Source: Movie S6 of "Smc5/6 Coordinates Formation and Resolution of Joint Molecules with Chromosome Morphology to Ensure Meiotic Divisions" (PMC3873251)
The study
The authors deplete subunits of the Smc5/6 complex (Smc5 or Nse4) specifically in meiosis in diploid budding yeast (Saccharomyces cerevisiae, SK1), by placing the gene under the CLB2 promoter, which is strongly repressed in meiosis. They then examine recombination, cohesin and chromosome segregation.

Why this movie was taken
It is the smc5 (Smc5-depleted, strain Y2673) example, to be compared with wild type and nse4. Green: Rec8-GFP, the meiotic cohesin subunit. Magenta: two proteins shown in the same colour, CNM67-mCherry (spindle pole bodies, used to follow spindle length) and Pds1-tdTomato (securin, used to stage anaphase I onset). Single panel. Live cells were imaged at 30°C after 6-8 h in sporulation medium; 6-7 z-planes 1 µm apart, figures presented as maximum projections. The methods give one stack every 5 min for 90 min, then every 20 min for 80 min, then every 45 min for 90 min; no clock or scale bar is visible in the frames checked.

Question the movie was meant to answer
How do the amount and location of Rec8 change over time, relative to the spindle pole and securin markers, when Smc5 is depleted?

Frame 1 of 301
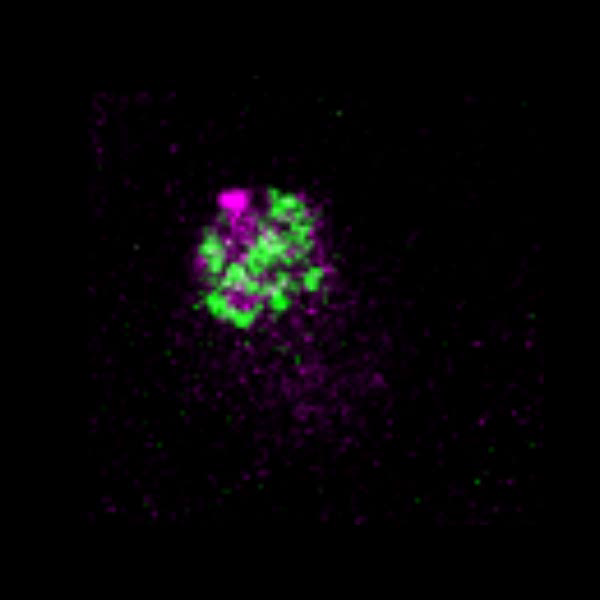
This yeast nucleus is still in meiotic prophase I, or only just leaving it, with its chromosomes held together by cohesin and no spindle yet resolved. Rec8, the meiotic kleisin, helps close cohesin around sister chromatids. It normally goes in two steps: separase cleaves arm Rec8 at anaphase I, freeing homologs joined by crossovers, while shugoshin-PP2A protects centromeric Rec8 until anaphase II. Securin (Pds1) restrains separase until APC/C destroys it.

Here Rec8 fills the nucleus in thick, interrupted, thread-like patches, as expected for cohesin along the axes of condensed chromosomes; the projection overlays them, so individual bivalents can't be traced. The diffuse signal among the patches is probably nuclear Pds1, meaning separase should still be held off. The single compact CNM67 focus at the nuclear edge marks the spindle poles, probably duplicated and still side by side, though one focus cannot prove duplication.

Smc5/6 is an SMC complex related to cohesin that helps resolve joint DNA molecules made during recombination. With Smc5 depleted, the test is whether Rec8 leaves the arms on time once Pds1 disappears and the poles separate, or lingers on chromosomes that fail to part. Nothing in this frame yet looks clearly abnormal.

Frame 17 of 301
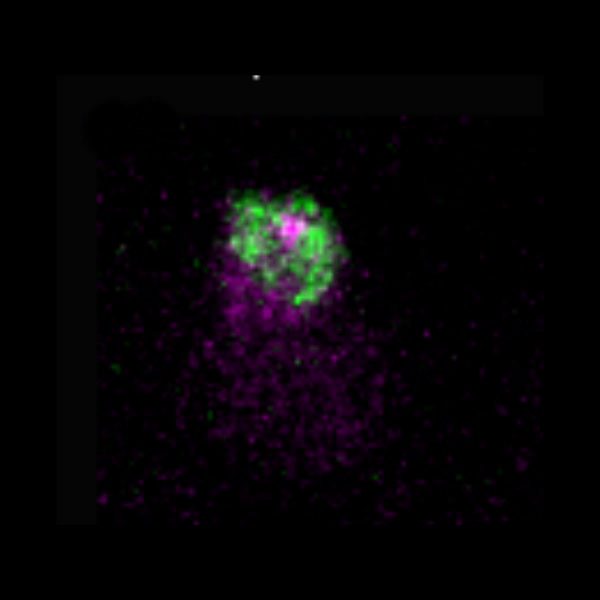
The nucleus has not begun anaphase I: cohesin remains on the chromosomes throughout it, and the spindle poles have not visibly separated. CNM67 is still one focus, now lying over the Rec8 mass instead of at its edge, so the nucleus has probably turned. A short spindle seen end-on would look the same in projection.

The chromosomes have rearranged, with Rec8 changing from thick, separate patches to a finer, more continuous mesh in a slightly smaller area. In budding yeast, cytoplasmic actin pulls telomeres through the nuclear envelope and keeps prophase chromosomes moving, which could explain this. Bivalents drawing together as prophase ends is another possibility. Rec8 looks somewhat dimmer, but with no pole separation, focus or bleaching is likelier than separase cleavage.

Diffuse signal, probably Pds1, persists and extends beside the Rec8 mass, perhaps into nucleoplasm or nucleolus holding little Rec8. That would keep separase restrained; no Smc5-specific defect is evident yet.

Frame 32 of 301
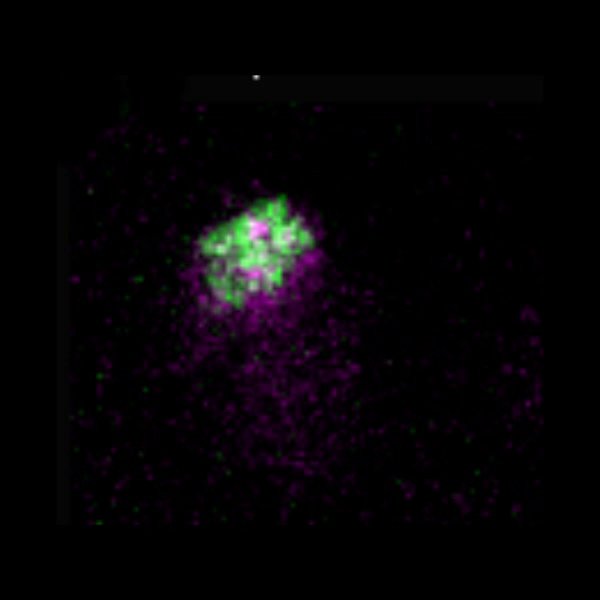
The cell may be assembling its first meiotic spindle, while cohesin remains intact on the chromosomes. The original CNM67 focus looks smaller and dimmer, and a second, weaker spot has appeared on the far side of the Rec8 mass, about half a nucleus away. That fits duplicated spindle poles parting to form a short spindle with bivalents between and around them. The second spot is faint enough to be a local patch of Pds1, so it needs to persist before pole separation is certain.

The chromosomes have drawn into a more compact, angular cluster, as expected if microtubules are gathering bivalents, although nuclear rotation could contribute. Rec8 shows no loss and looks at least as bright as before, so its earlier dimming was not the start of cleavage. Diffuse signal, probably Pds1, still overlaps and rims the chromosomes, so separase should remain inhibited. If this is a spindle, the nucleus is in prometaphase or metaphase I, and retaining Rec8 here is normal, not yet a Smc5-depletion defect.

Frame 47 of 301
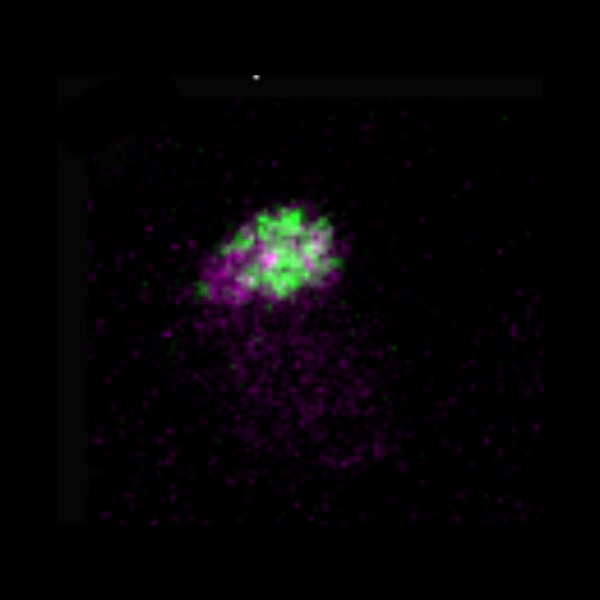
This cell is still before anaphase I: its chromosomes remain one Rec8-coated group, and securin is still present. The nucleus has been reorganised, probably within a single 5-min imaging step. Most Rec8 is now in a compact, coarser cluster, while a Rec8-poor zone beside it holds concentrated diffuse signal, probably nuclear Pds1, with a small Rec8 spot at its outer edge. Chromosomes drawn to one side would leave such a zone, and the spot could be part of an outlying chromosome. A nucleolar region, where rDNA tends to carry little Rec8, or nuclear rotation is also possible.

The main CNM67 focus lies within the Rec8 cluster. A fainter spot is present on the other side, but closer and differently oriented than the candidate second pole in the last note, so a bipolar spindle remains unproven. Rec8 shows no overall loss, as expected while Pds1 restrains separase, so its persistence still cannot be attributed to Smc5 depletion.

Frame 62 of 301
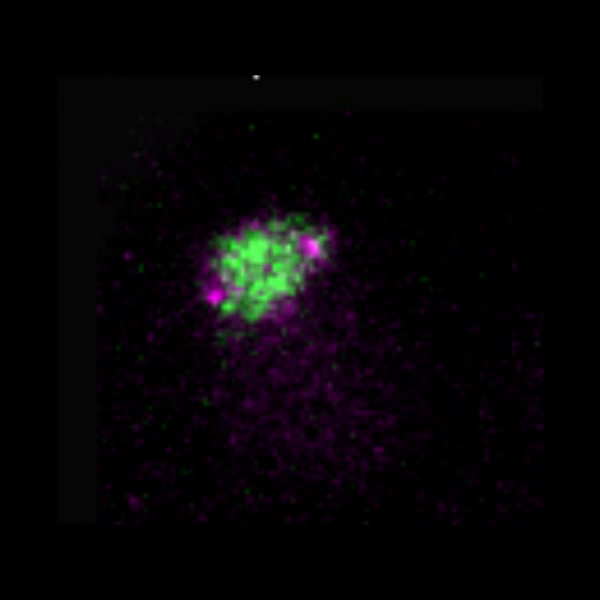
The cell now has a bipolar meiosis I spindle, the first unambiguous pole separation in this movie. The single strong CNM67 focus has given way to two bright foci on opposite sides of the chromosomes, within one imaging step. Kinesin-5 motors, which in yeast slide antiparallel microtubules apart, probably drove this; rotation of an already short spindle into view may have made it look more abrupt.

The chromosomes remain one Rec8-rich mass between the poles. Arm cohesin distal to crossovers would hold homologs together against spindle pull, so this looks like prometaphase or metaphase I. The Rec8-poor zone has closed up or turned out of view.

Securin is still in place. Diffuse signal, probably Pds1, remains spread through the chromosome mass at about four times its level in the rest of the cell, although strong Rec8 makes it hard to see in the overlay. It is only slightly weaker than before, too small a change to mean that APC/C has begun destroying it. Separase should therefore still be restrained, and the undiminished Rec8 is what a normal metaphase I cell would show. Smc5 depletion has not stopped the poles from separating into a spindle.

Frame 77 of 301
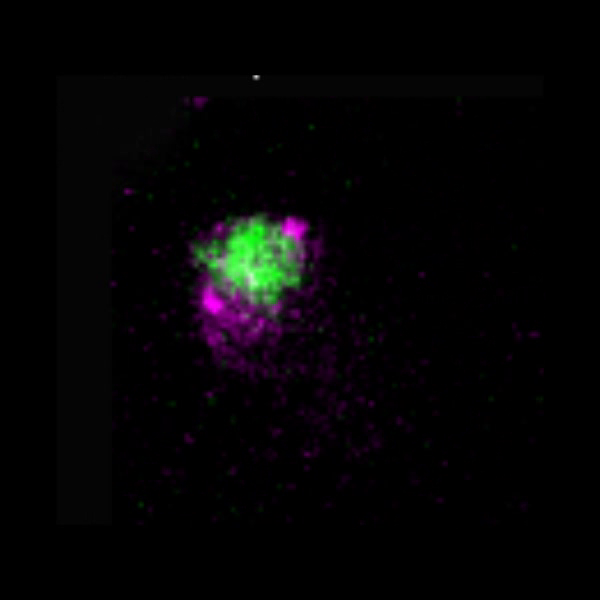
The cell is holding a metaphase I-like spindle of constant length, and separase still appears to be restrained. The two CNM67 foci persist on opposite sides of the chromosomes with almost unchanged spacing, although their axis has tilted. This confirms a bipolar spindle that has turned but not begun anaphase elongation.

Securin is clearly still present. Diffuse Pds1 signal again fills a Rec8-poor zone next to one pole and also continues through the chromosome mass, so it marks the whole nucleus. Nuclear rotation or a focus change probably hid this zone before, though new Pds1 accumulation is possible. The zone is probably nucleoplasm or nucleolus beside the spindle.

The chromosomes form a rounder, denser Rec8 mass between the poles, with a small extension on one flank that may be an incompletely gathered bivalent. Microtubule pulling balanced by cohesin-held crossovers would produce such a cluster. Rec8 remains strong, as expected before securin loss, so this is not yet a Smc5-depletion defect.

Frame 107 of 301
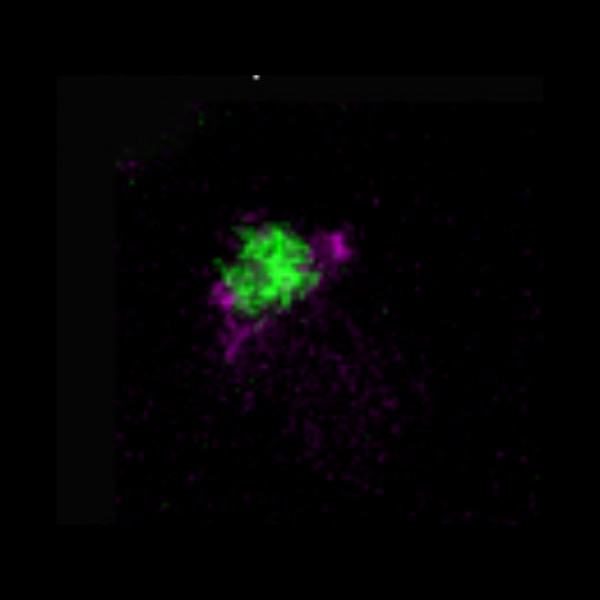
APC/C has probably begun destroying securin, but the job is unfinished: cohesin still coats the chromosomes and anaphase has not begun. Midway through the interval, diffuse Pds1 still filled the Rec8-poor zone and overlapped the chromosomes. Within one further imaging step the signal over the chromosomes fell by about half, and the zone lost most of its fill. The faint signal in the rest of the cell did not fall with it, so bleaching or a display change is an unlikely sole cause, although the CNM67 foci also dimmed and focus may contribute.

Some nuclear signal clearly remains over the chromosomes and beside one pole, where it may be Pds1 with separase on the spindle. A thin streak of unclear origin lies beside the other pole. The poles are only slightly farther apart, and spindle tilt, which briefly brought one focus over the chromosomes, could explain the difference.

Rec8 remains a single, sharply textured mass. That is not evidence of resistance to separase: in the wild-type movie, Rec8 likewise stays intact while Pds1 is partly reduced, in the steps just before anaphase I. Nothing here yet separates Smc5 depletion from normal timing.

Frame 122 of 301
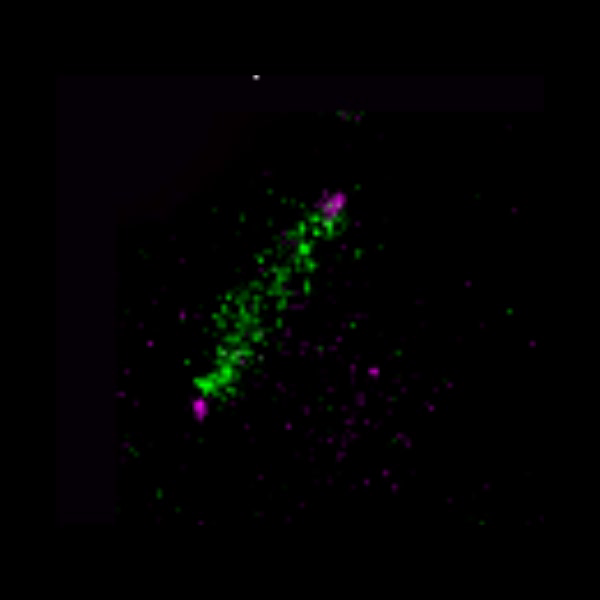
The cell has entered anaphase I: the spindle has elongated within one imaging step, and separase has begun removing Rec8. The CNM67 poles are twice as far apart, and the Pds1 left in the last step has fallen to about the level of the rest of the cell. This order supports completed securin destruction as the trigger. Released separase would cleave arm Rec8, while spindle motors push the poles apart.

The compact Rec8 mass has become a dim, speckled band running nearly pole to pole. Total Rec8 signal is roughly 30-40% lower, though display scaling limits this figure; the rest looks dimmer partly because it is stretched over a longer spindle. The strongest patch is close to one pole and a weaker group lies near the other, probably protected pericentromeric Rec8 on centromeres pulled poleward.

The Rec8 between the poles probably marks chromosome arms stretched along the spindle, or cleaved Rec8-GFP fragments not yet degraded. It is not a Smc5 defect in itself, because the wild-type movie shows the same continuous band in its first anaphase I step, with a similar share of Rec8 between the poles. The informative test is whether the midzone clears as the spindle lengthens.

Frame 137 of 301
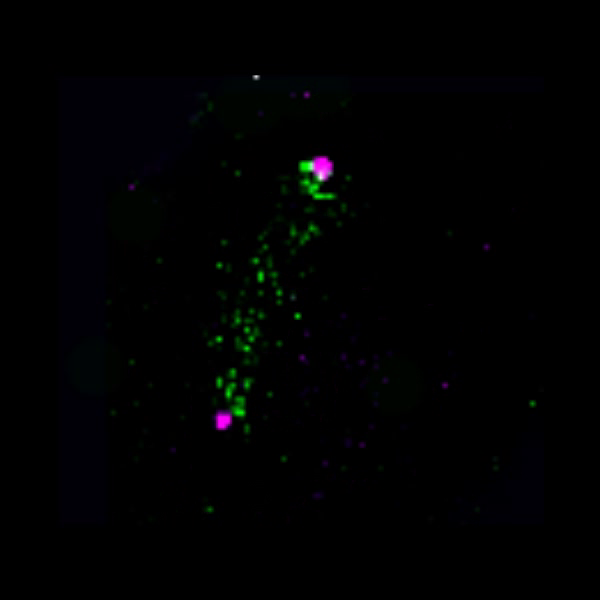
The cell is further into anaphase I, still losing cohesin between the poles while Rec8 survives near them. The continuous Rec8 band has thinned to sparse specks over one imaging step, and the signal in the middle of the spindle has fallen by more than half. The CNM67 foci are brighter and more compact than before, so defocus is an unlikely cause, though GFP bleaching and display may contribute. Continuing separase cleavage, with degradation of the fragments, fits best, and diffuse Pds1 has not returned.

Small Rec8 clusters now stand out beside both poles, with the brighter one touching its pole. This is the pattern expected of shugoshin-protected pericentromeric cohesin on centromeres pulled poleward. The poles are only about a tenth farther apart, so elongation has slowed after its initial jump, or the spindle has tilted.

The specks still form a line from pole to pole. At the matching step in the wild-type movie, Rec8 has already parted into two polar groups and left the spindle middle nearly empty. Here about a quarter of the remaining Rec8 lies in the central two fifths of the spindle. That fits chromosome arms still trailing between the poles, probably because joint molecules were not resolved without Smc5, rather than cohesin that separase cannot cut. One cell of each kind, without a DNA label, cannot settle it.

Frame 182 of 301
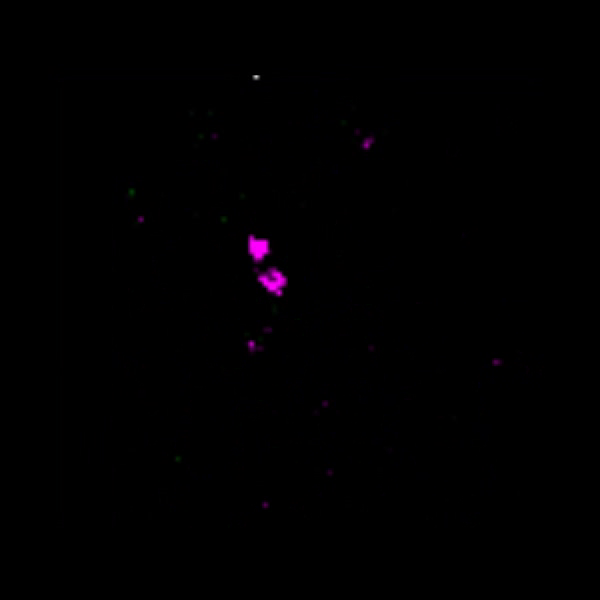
The chromosomes have probably failed to stay apart: the poles pulled back from an extended anaphase I spindle to lie close together, and Rec8 has dropped to or below detection. The CNM67 foci first moved slightly farther apart as midzone Rec8 dwindled to scattered specks, leaving a small crescent facing one pole and a few dots by the other. This polar remnant, probably protected pericentromeric cohesin, supports bulk arm Rec8 removal without Smc5.

The poles then fell to about a third of their separation within one imaging step, and to about a seventh in the next. In the wild-type movie the poles stay far apart from anaphase I until four foci appear, so this return is not just normal spindle disassembly. The spindle has probably disassembled while unresolved joint molecules still tethered the chromosomes. In a companion movie of another Smc5-depleted cell, an elongated anaphase I spindle is replaced by a short one inside a single chromatin mass, and anaphase spindles also collapse in smc6 mutants that cannot separate their chromatin (PMC3873250). Tilt could shorten the apparent distance, but hardly this much. One focus is irregular, so poles may be duplicating, but four are not resolved.

Polar Rec8 faded last. This last image is displayed so dark that weak Rec8 could be hidden, so its absence does not prove second-step cleavage. Wild-type polar Rec8 also becomes faint before four poles resolve.

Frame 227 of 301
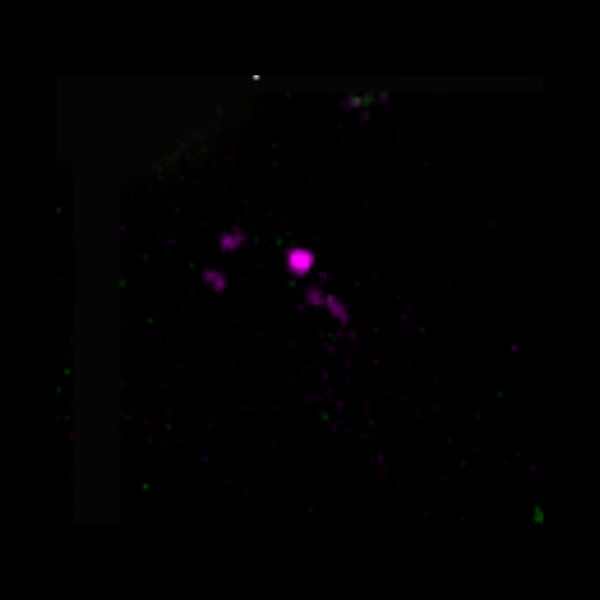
The cell has probably entered meiosis II even though its poles never moved back apart after anaphase I. The two CNM67 signals were replaced first by a tight group of three foci with a weaker fourth farther away, then by four distinct foci spread more widely. Each meiosis I pole duplicates before meiosis II, so four are expected. Wild-type poles duplicate as two pairs on well-separated sides of the cell; here they appear within one small region. That fits pole duplication after the spindle recoiled, around chromosomes that are probably still one mass.

Now two dim foci lie on one side and two, one of them elongated, on the other, with a single bright focus between. These could be two spindles, but the foci rearrange too much between imaging steps to pair them. Five signals exceed the expected four, so one may be residual Pds1, aggregated marker or a fragmented pole.

No bright Rec8 structure remains. A faint cluster of specks among the poles in the preceding step stood above the surrounding background and is weaker now. It may be residual pericentromeric Rec8, but the wild-type movie keeps a similar faint halo, so nuclear background is possible. Large amounts of cohesin are unlikely to be what holds chromosomes together. Other smc5/6 mutants also duplicate and elongate their poles despite unsegregated DNA (PMC3820751), so the spindle cycle runs on regardless of remaining DNA links.

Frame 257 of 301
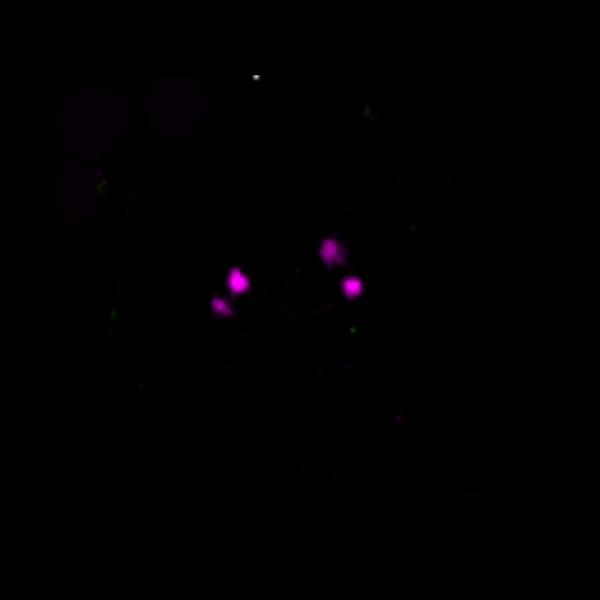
The cell now shows the four spindle poles expected of meiosis II, so both poles inherited from meiosis I have probably duplicated despite Smc5 depletion. The CNM67 signals settled into two pairs, with a faint fifth spot that has since vanished. The last note's extra focus was therefore probably residual or aggregated signal rather than a true pole.

The simplest reading is two short meiosis II spindles, one per pair. Their poles are only about a quarter to a third as far apart as the meiosis I metaphase poles were, and one imaging step changed this little. If the movie starts with the first image stack, that step is only about 5 min, too short on its own to call a stall. Still, in the wild-type movie the poles of each pair start farther apart and double their spacing in one such step, so these spindles have not yet made an anaphase II-like elongation. Physical links between chromosomes could hold them short, but a normal metaphase II pause fits too. Pairing is also uncertain: two side-by-side longer spindles could each join a pole from either pair.

Rec8 showed only brief, faint specks, and Pds1 no diffuse return. Securin does not visibly return in the wild-type movie either, so its absence cannot stage this division. Large amounts of cohesin are unlikely to hold the chromosomes together, though bleaching and dim display limit this.

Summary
Cohesin containing Rec8 holds meiotic chromosomes together until APC/C destroys securin (Pds1) and frees separase. In this Smc5-depleted cell, Rec8 coated the chromosomes through late prophase (frames 1-47), with diffuse signal, probably Pds1, throughout the nucleus. The spindle poles resolved clearly by frame 62 and held a metaphase I-like spacing. By frame 107, nuclear Pds1 had fallen by about half while Rec8 remained strong. By frame 122, Pds1 was essentially gone, the spindle had doubled in length and some Rec8 was lost; by frame 137, only specks lay between the poles, with small clusters beside each. The poles then fell back to about a third (frame 167) and a seventh (frame 182) of their greatest separation. Four poles appeared before frame 227, close together, and formed two short pairs by frame 257. The pairs rearranged by frame 272, and by frame 287 four main foci were widely dispersed. The cell therefore probably went on through meiosis II.

There is no clock, but the movie holds 20 images, each shown for about 15 frames. If it starts with the first stack, they are 5 min apart up to frame 272 (90 min), and the last follows a 20-min gap. Pds1 then fell at about 35 min, anaphase I followed by 40 min, and the poles pulled back by 55-60 min.

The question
The movie answers this in part. Without Smc5, Rec8 stays abundant along chromosomes while Pds1 persists (frames 1-77) and while Pds1 is only partly lost (107), as in wild type. It then spreads into a pole-to-pole band and falls as the poles separate (122). The remainder is concentrated beside the poles, with specks between them (137), and is near or below detection by frame 182. Bulk arm cohesin is removed over a similar number of steps to the wild-type movie, so persistent Rec8 is unlikely to be the main barrier to segregation. Other work agrees: smc6 mutants remove Rec8 from chromosome axes, yet their DNA stays together through recombination-dependent joint molecules (PMC3820751).

What differs from wild type is location and spindle behaviour. Midzone Rec8 lingers a step longer here, and the poles return together instead of staying apart. This movie has no DNA label, the comparison is one cell of each kind, and bleaching, focus and display changes limit quantification, especially of late Rec8.

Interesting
First, Rec8 specks still lined the spindle at frame 137, when the wild-type midzone at the matching step was nearly empty. The first anaphase band (122) is normal, because wild type shows it too. The later specks could mark arms trailing on unresolved joint molecules, or cleaved fragments awaiting degradation. Confidence is low to moderate. Imaging histone and Rec8 together, with and without Spo11, which makes the breaks that start recombination, would test this.

Second, the poles recoiled after anaphase I. The nse4 movie shows this too, and a companion movie of an Smc5-depleted cell shows an elongated spindle replaced by a short one within a single chromatin mass. Tethering by DNA joints is the most likely cause (moderate confidence); anaphase spindles also collapse in smc6 mutants that fail to separate their chromatin (PMC3873250). Tubulin and histone imaging in many cells, with and without Spo11, would test whether removing the joints keeps the poles apart.

Third, the later pole pairs stayed short through frame 257, while wild-type pairs doubled their spacing within one step. The wide dispersal by frame 287 argues against a permanent stall, so a delay is possible but speculative. Polar Rec8 became very faint before four poles resolved, but it does in wild type as well, so early loss of protection need not be invoked. Lower-dose imaging of Rec8 and shugoshin would be needed to time its final removal.

